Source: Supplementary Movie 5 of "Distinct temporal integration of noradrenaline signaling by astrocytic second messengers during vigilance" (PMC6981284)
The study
The authors use two-photon imaging in living mice to ask how activity of noradrenaline-releasing axons from the locus coeruleus (LC) relates to calcium and cAMP in cortical astrocytes, using light stimulation of the axons, air puffs and fear conditioning.

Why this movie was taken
It is one of two example movies of axons and astrocytes recorded together in awake mice without any stimulus, chosen to illustrate different patterns of axon activity. In NAT-Cre mice, LC axons express the calcium sensor GCaMP6.f and astrocytes express the red calcium sensor R-CaMP1.07 (GFAP promoter); both brighten when calcium rises. The panels are unlabelled: the left (yellow-orange on black) is most likely the axons, the right (red) the astrocytes. The axon analysis used the median image as reference, so the left panel may be processed. Awake imaging was in the auditory cortex; fields are 400 × 400 µm. LC axon imaging was at 5 Hz, but this movie's frame interval is not stated; no clock or scale bar.

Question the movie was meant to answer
How does calcium in the noradrenergic axons change over time, and what does astrocyte calcium do in the same period?

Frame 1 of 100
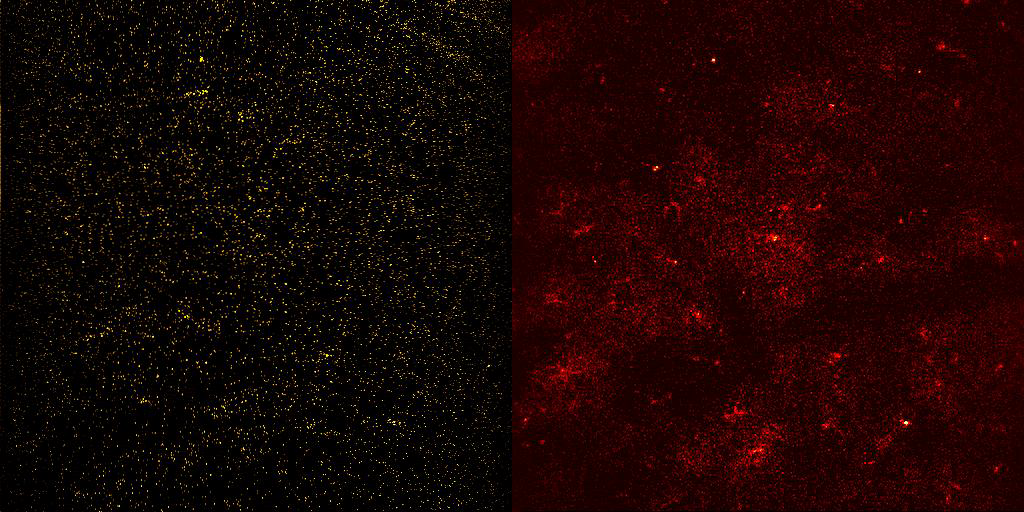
Noradrenergic axons from the locus coeruleus thread through the auditory cortex of an awake, unstimulated mouse, among the astrocytes they are thought to signal to. When LC neurons fire, calcium enters their axonal varicosities and triggers noradrenaline release, much of it into the extracellular space rather than at tight synapses. In other work, noradrenaline acting on astrocyte α1-adrenergic receptors drives Gq-IP3 release of stored calcium, a response lagging by seconds and often shared by many astrocytes. Here GCaMP reports calcium in the axons and R-CaMP calcium in the astrocytes, so the movie can show whether spontaneous axon activity is brief, sustained or coordinated, and whether astrocytes follow.

At this moment the axons show no clear, field-wide activation: most of the axon signal is fine scattered speckle, probably detector noise amplified by processing, with only a few short clusters that could be active varicosities. The astrocytes are not in a uniform calcium surge either. R-CaMP is weak and patchy, with hazy areas that probably include the fine processes of some cells, and small brighter spots that could be somata, processes or local calcium events. Sensor expression also varies between cells, so a single frame cannot separate raised calcium from more sensor; this is a provisional baseline.

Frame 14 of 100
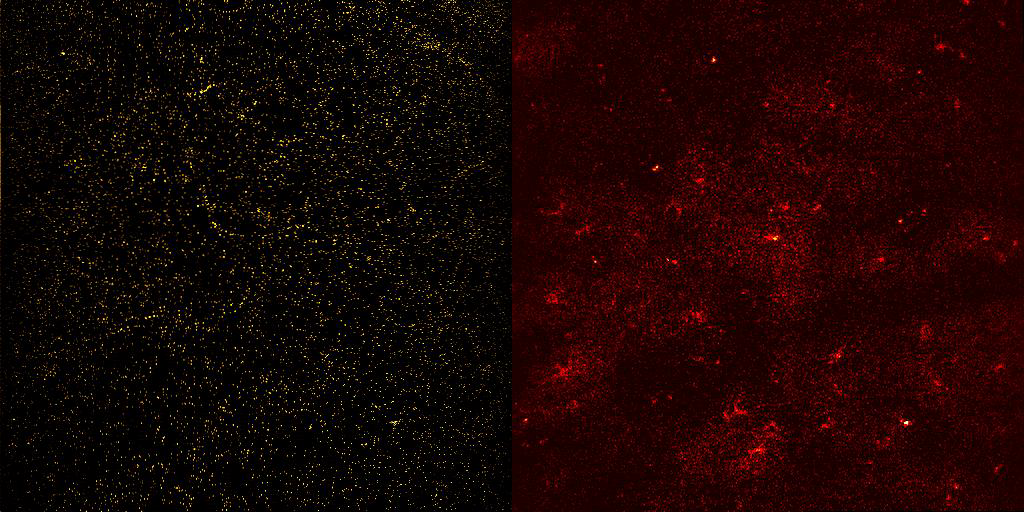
The noradrenergic axons stay without a coordinated burst, so no shared surge of noradrenaline is likely to have reached these astrocytes. A short, smooth, curved structure in the upper part of the field keeps returning at the same place. It shows no row of beads, no continuing line and no calcium-like rise and decay, only frame-to-frame flicker. A static label or autofluorescent element is therefore at least as likely as a stretch of LC axon. A few other short, beaded stretches stand out faintly, perhaps varicosities with slightly raised calcium, but they barely exceed the flicker.

The astrocytes show no new calcium rise. Most of their compact bright spots persist in place, which argues against brief local calcium events, suggested earlier, and favours sensor-rich somata or processes, or autofluorescence. The hazy signal around the central and lower-left cells, probably fine processes, fades slightly and gradually. That could be calcium settling after activity before the movie began, though bleaching or a small focus shift could also explain it.

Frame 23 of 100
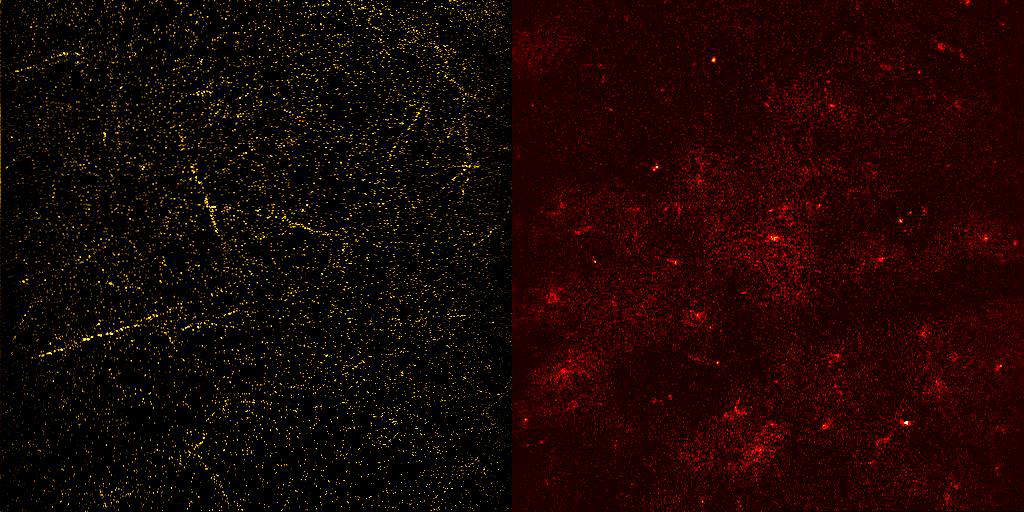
The LC axons have now switched on together: calcium has risen along several separate stretches that were lost in the noise two frames earlier. Bright beads, spaced like varicosities, trace a long axon in the lower left, an oblique one near the centre and fainter ones toward the field's edges. Such a near-simultaneous onset suggests a shared volley of LC spikes opening voltage-gated calcium channels, though some segments may be branches of one neuron. Movement bringing axons into focus is less likely, because the compact astrocyte spots hold their positions. The central and lower-left axons overlap faint beaded stretches noted earlier, which supports those being real axons.

The astrocytes have not responded: R-CaMP shows no new rise, and some hazy areas dim slightly further. Noradrenaline is probably being released now, but receptor-driven store release takes longer, so the missing response could reflect delay or too little transmitter. Whether axon activity persists will help distinguish these.

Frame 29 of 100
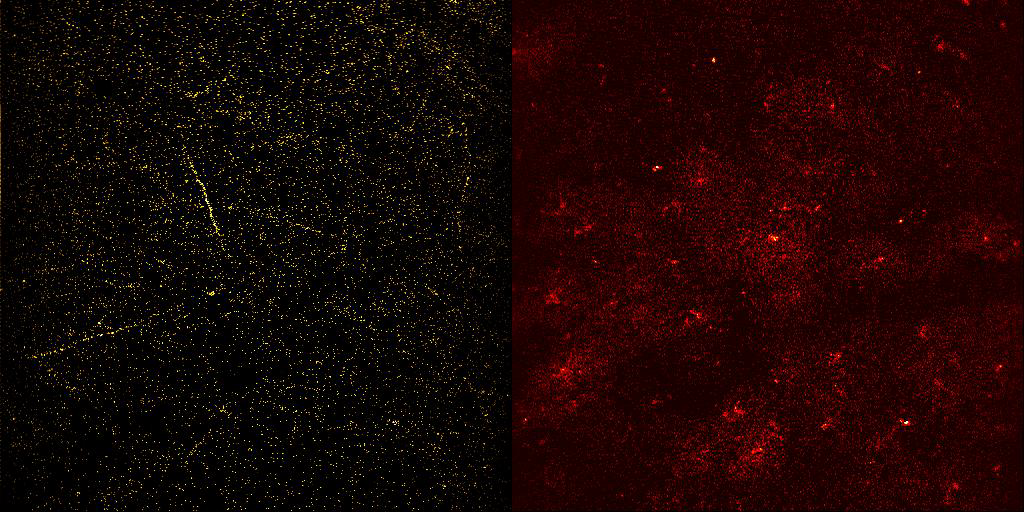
The LC axons sustained their shared activation for several frames, and it is now subsiding unevenly. Calcium first stayed high or rose further along the recruited stretches, with fainter axons joining near the edges of the field. Most then dimmed by the current frame: the upper-left axon is lost in the noise and the long lower-left one is weaker and shorter. Spiking has probably slowed, letting pumps and exchangers clear calcium from the varicosities.

The oblique central axon stays bright while the stretch beside it fades. A beaded link briefly seemed to join the two, so they may be branches of one neuron that clear calcium differently, but crossing axons with separate firing would look similar.

The astrocytes still show no convincing calcium rise; changes in their hazy areas stay within frame-to-frame flicker. Axon activity has therefore outlasted its onset without an astrocyte response so far, but a delayed one remains possible because the frame interval is unknown.

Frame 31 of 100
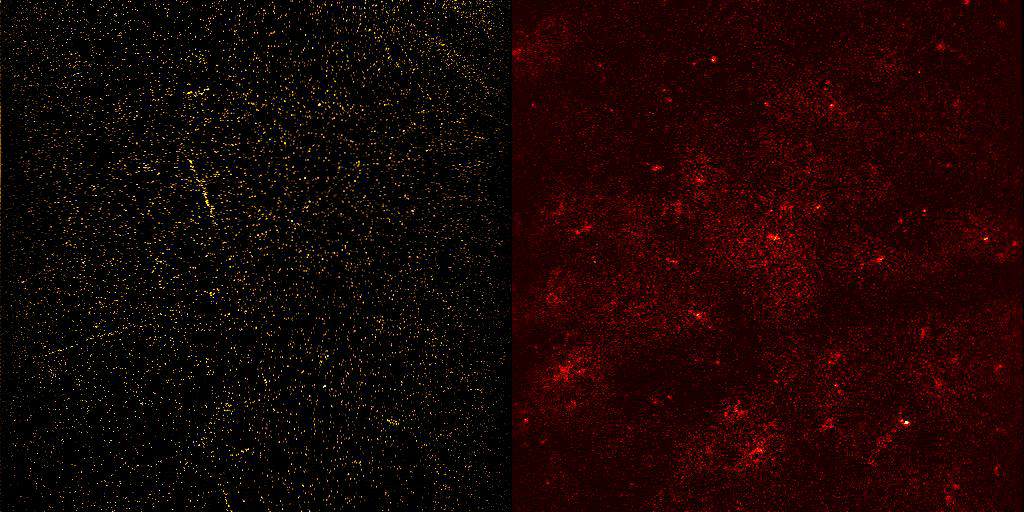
The shared activation of the LC axons is now close to ending, as calcium drains even from the oblique central axon that had outlasted its neighbours. That axon still holds most of its length at first, then becomes shorter, dimmer and broken, at about half its peak signal, while the long lower-left axon falls to a faint trace and the neighbouring axon is already back at rest. The central axon therefore recovers later rather than staying active, perhaps because it carried more spikes or clears calcium more slowly. Slight brain movement could add to its jagged look, but would not easily explain fading in both axons. The short curved structure in the upper field looks the same before and after the burst, which fits a static label rather than an axon that took part.

The astrocytes show no field-wide calcium rise. In a few small areas of haze left of centre, probably fine processes, R-CaMP sits about 10% above its earlier level. That is close to flicker, so it can only be called a possible start of a local response to the noradrenaline just released.

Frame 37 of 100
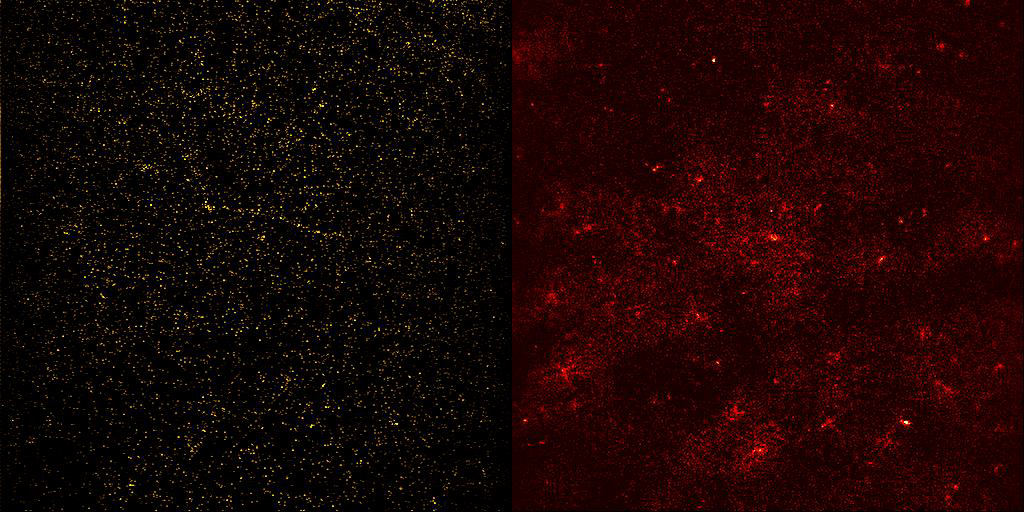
The shared LC volley is fading out, as pumps and exchangers probably clear the remaining calcium after spiking slows, and the astrocytes now begin to respond locally. The oblique central axon first reappears as a smooth line, so its broken look in the previous note was probably brain movement, then dims to a few beads. Its neighbour and the beaded link beside it do the opposite: silent two or three frames ago, they brighten again to about a third to half of their volley peak, with one gap. Such independent reactivation fits a separate axon crossing the oblique one better than a branch of the same neuron.

In several small areas of astrocyte haze, mostly 10–25 µm across, R-CaMP climbs 15–30% above its earlier level. They lie left of and below the central cell, at the far left and in two places at the lower right. Their slow, sustained rise, first clear about ten frames after the axons switched on, fits store release in fine processes, probably driven by noradrenaline, though local synaptic activity could contribute. The somata change little, and most of the field does not respond. The brightest lower-right spot matches one in the axon channel, suggesting autofluorescence or bleed-through there.

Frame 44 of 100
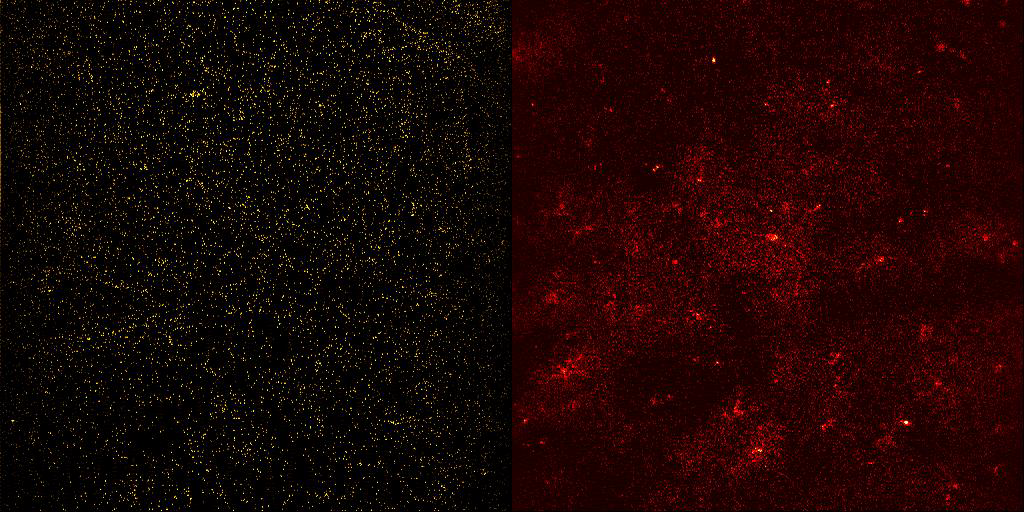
The shared LC volley has ended, while the astrocyte calcium that followed it is near its height. The oblique central axon, still a few beads at the last note, drops into the noise and does not return as a traceable line, so its calcium has probably been cleared to near resting levels and noradrenaline release from these axons has probably fallen. A faint beaded stretch in the lower left emerges only in the current frame, too weak to count as renewed activity.

The astrocytes hold raised calcium in scattered patches of fine processes. The patch at the lower right peaks about 40% above baseline and begins to fall. Those just left of the central cell and further left keep climbing to 30–45%, and one below the central cell is already fading. Neighbouring patches thus peak several frames apart, as expected for local store release rather than one wave or a focus change. Together they cover only about 2–3% of the field, and the somata hardly change. One volley seems to reach threshold in small compartments without engaging whole cells. That these rises outlast axonal calcium is typical of Gq signalling.

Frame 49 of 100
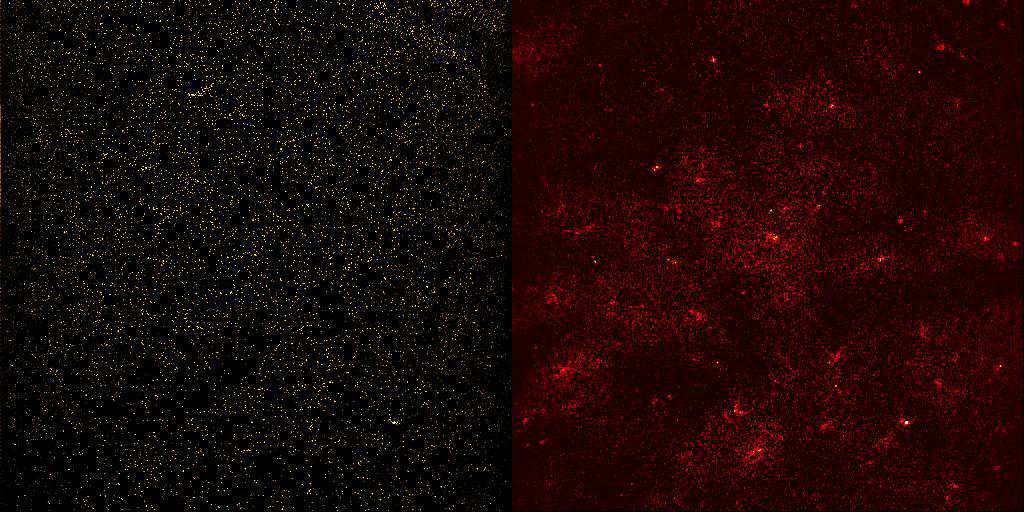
The LC axons stay quiet after their volley, so noradrenaline release here has probably returned to a low, spontaneous level, and the astrocytes' local response begins to recede. The faint lower-left axon stretch that emerged at the last note disappears in the next frame, so it was not a renewed burst, and the oblique central axon stays lost in the noise. The short curved structure in the upper field varies in apparent length, with a small grainy patch beside it, but its brightness only flickers around a constant level, so it gives no evidence of calcium entry in one axon.

In the astrocytes, raised R-CaMP shrinks to roughly half the area it covered at the last note. The lower-right patch falls from about 30% to 17% above baseline and the far-left one returns to baseline. The patch left of the central cell stays about 40% up, and one further left peaks early in this interval before falling. Calcium is probably being pumped back into stores and out of these processes at different times, since each compartment was triggered separately. The central and larger left somata show no matching rise, so the activity has stayed local.

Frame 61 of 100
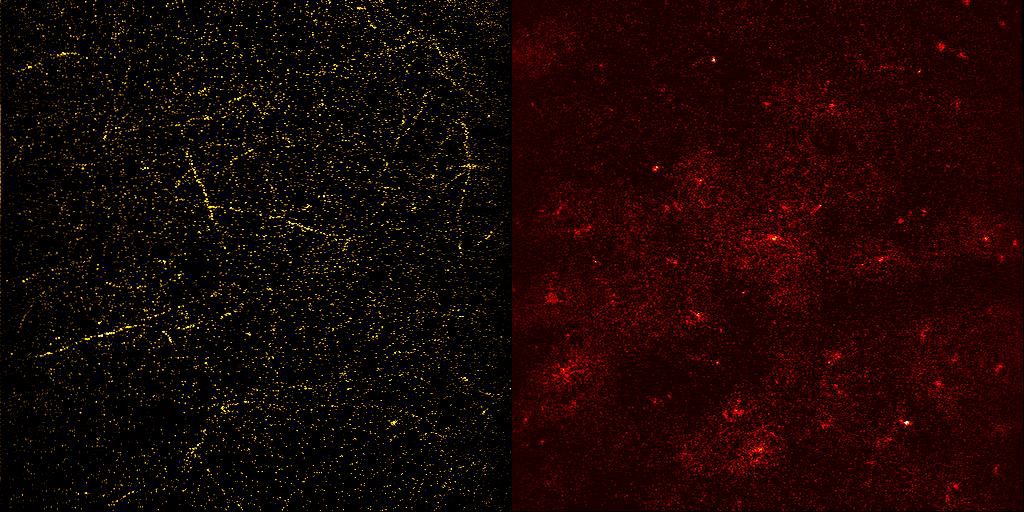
The LC axons fire a second shared volley: calcium stays near rest until one frame ago, then rises along most of the arbor within a single frame. The same oblique central and long lower-left axons light up again, so both stretches were excitable throughout the quiet period, and a common LC drive is reaching them repeatedly. A long axon near the right edge, a bent one in the lower centre and stretches in the upper field are also visible. The right-hand and upper-left axons are already near their peak, whereas the oblique one has reached only about two-thirds of its own.

The link between the oblique axon and its neighbour returns with them, which shared drive would produce whether they branch or cross. The texture of this frame suggests slight brain movement, perhaps because the mouse moved or became aroused, but most astrocyte spots hold position, so a focus shift alone is unlikely to reveal so many axons.

The astrocytes have largely recovered from the local rises that followed the first volley: most patches are back near baseline, with a few left of the central cell still slightly raised. No new rise accompanies this onset, as expected when receptor-driven store release lags by several frames.

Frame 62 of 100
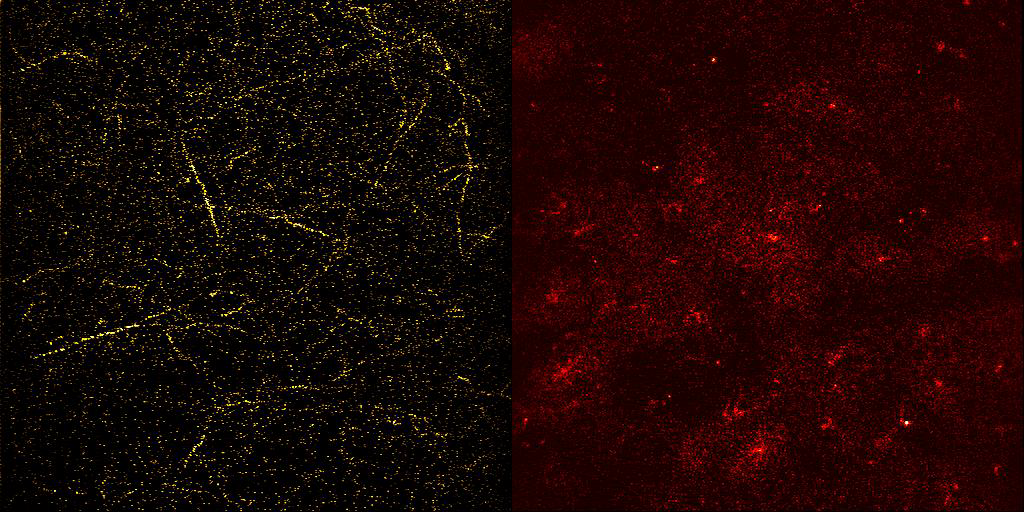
The second LC volley is still building: within one frame, calcium rises further in axons already active and becomes detectable in slightly more of the arbor. The oblique central and long lower-left axons become brighter and more continuous, while the long right-hand axon can now be followed up toward the top edge, where neighbouring stretches also appear. Continued spiking probably adds calcium faster than the varicosities clear it, although GCaMP's own rise time could contribute. About nine-tenths of the traceable arbor is active, hardly more than at the height of the first volley, but the average axon signal is roughly a quarter higher. The same population is therefore being driven, perhaps with more closely spaced spikes.

The oblique axon's neighbour also brightens and extends around a bend, but the link between them weakens where it meets the oblique axon, as it could if the two merely cross.

The astrocytes show no shared calcium rise yet. A few compact spots dim, probably from slight brain movement, and the haze stays within flicker; one frame is too short to judge the response to this volley.

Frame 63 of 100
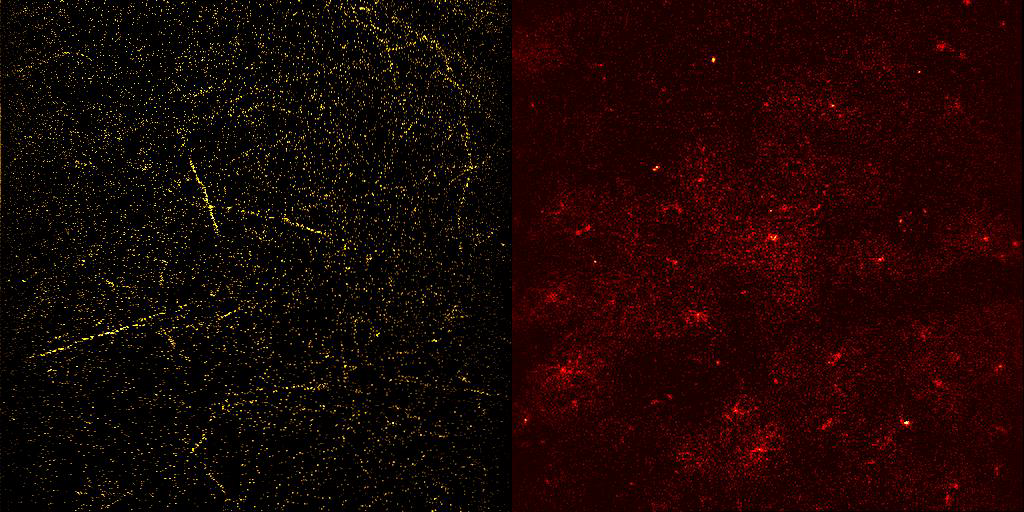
The second LC volley has passed its peak: calcium stays high in the core axons while much of the arbor weakens, and the average axon signal drops by more than a quarter in one frame. The oblique central axon remains bright but loses its upper end, and the long lower-left axon is still traceable along most of its length. The right-hand axon breaks into fainter fragments, and the curved upper-left stretch falls to about half and the neighbour's bend sinks into the noise. Meanwhile, a beaded stretch in the lower field becomes traceable toward the right edge, so axons are not all on the same time course. Uneven spiking or clearance probably explains this mixture, although slight brain movement may sharpen some one-frame losses.

The link between the oblique axon and its neighbour now shows beads close to their meeting point, so its weakening there in the previous note was probably not a lasting calcium change. This frame alone cannot tell branching from crossing.

The astrocytes still show no shared calcium rise. Several compact spots sharpen, and haze around the lower cells strengthens slightly, but one frame cannot separate this from refocusing.

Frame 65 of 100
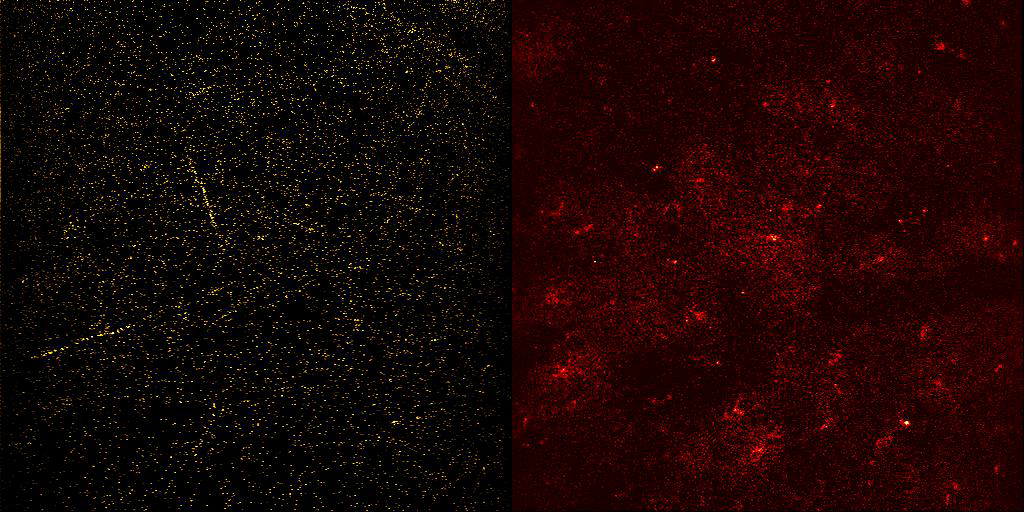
The second LC volley is now subsiding: spiking has probably slowed, so pumps and exchangers are lowering calcium across the arbor. The loss is stepwise. One frame after the last note, the right-hand and lower-field axons are reduced to faint stretches while the oblique central axon and its neighbour remain traceable. By the current frame the neighbour is down to scattered beads, and the oblique and lower-left axons are shorter and dimmer. This continued fading makes brain movement a weaker explanation for the losses in the previous note.

The volley peaked higher than the first but was much briefer, spending about three frames above half its peak against six. The oblique axon again outlasts most others: relative to its own peak it still holds about two-thirds of its signal, against about a quarter in its neighbour and almost none in the right-hand axon. Brightness alone would not slow its decay in this way, so it perhaps fires longer or clears calcium more slowly, for which heavy calcium buffering by the sensor is one possible reason.

The astrocytes show no new calcium rise; their haze and spots vary only within flicker. After the first volley the local rises took about ten frames to become clear, so no response is expected yet.

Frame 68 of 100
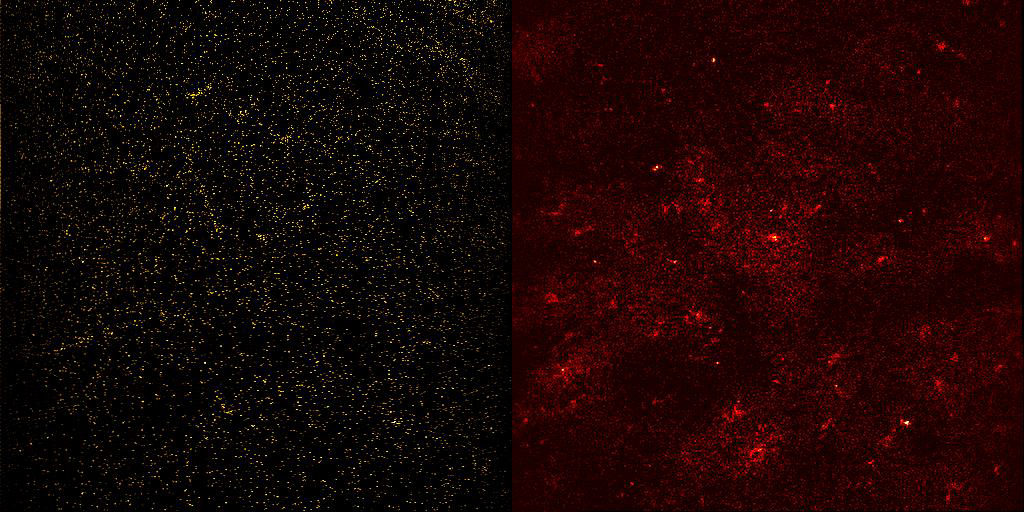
The second LC volley is nearly over, and the astrocytes begin a second round of local calcium rises. Spiking has probably slowed enough for calcium to be cleared even from the axons that held it longest. The lower-left axon shortens first and is only a faint trace by the current frame. The oblique central axon stays traceable until one frame ago, then drops to a few beads. As in the first volley, it outlasts most of the arbor, so this seems a consistent property of that axon, such as longer firing or slower clearance. The second volley recruited about the same arbor as the first, reached a higher peak and faded after fewer frames, so it need not have released more noradrenaline overall.

In the astrocytes, R-CaMP now rises about 20–30% in a few patches left of the central cell and at the edge of the dark area below it, while most other territories stay at baseline. The delay of about six frames from axon onset is similar to, or slightly shorter than, that after the first volley. Two of these patches also rose then, so some fine processes may respond more readily to noradrenaline, perhaps because they lie close to varicosities or hold fuller stores.

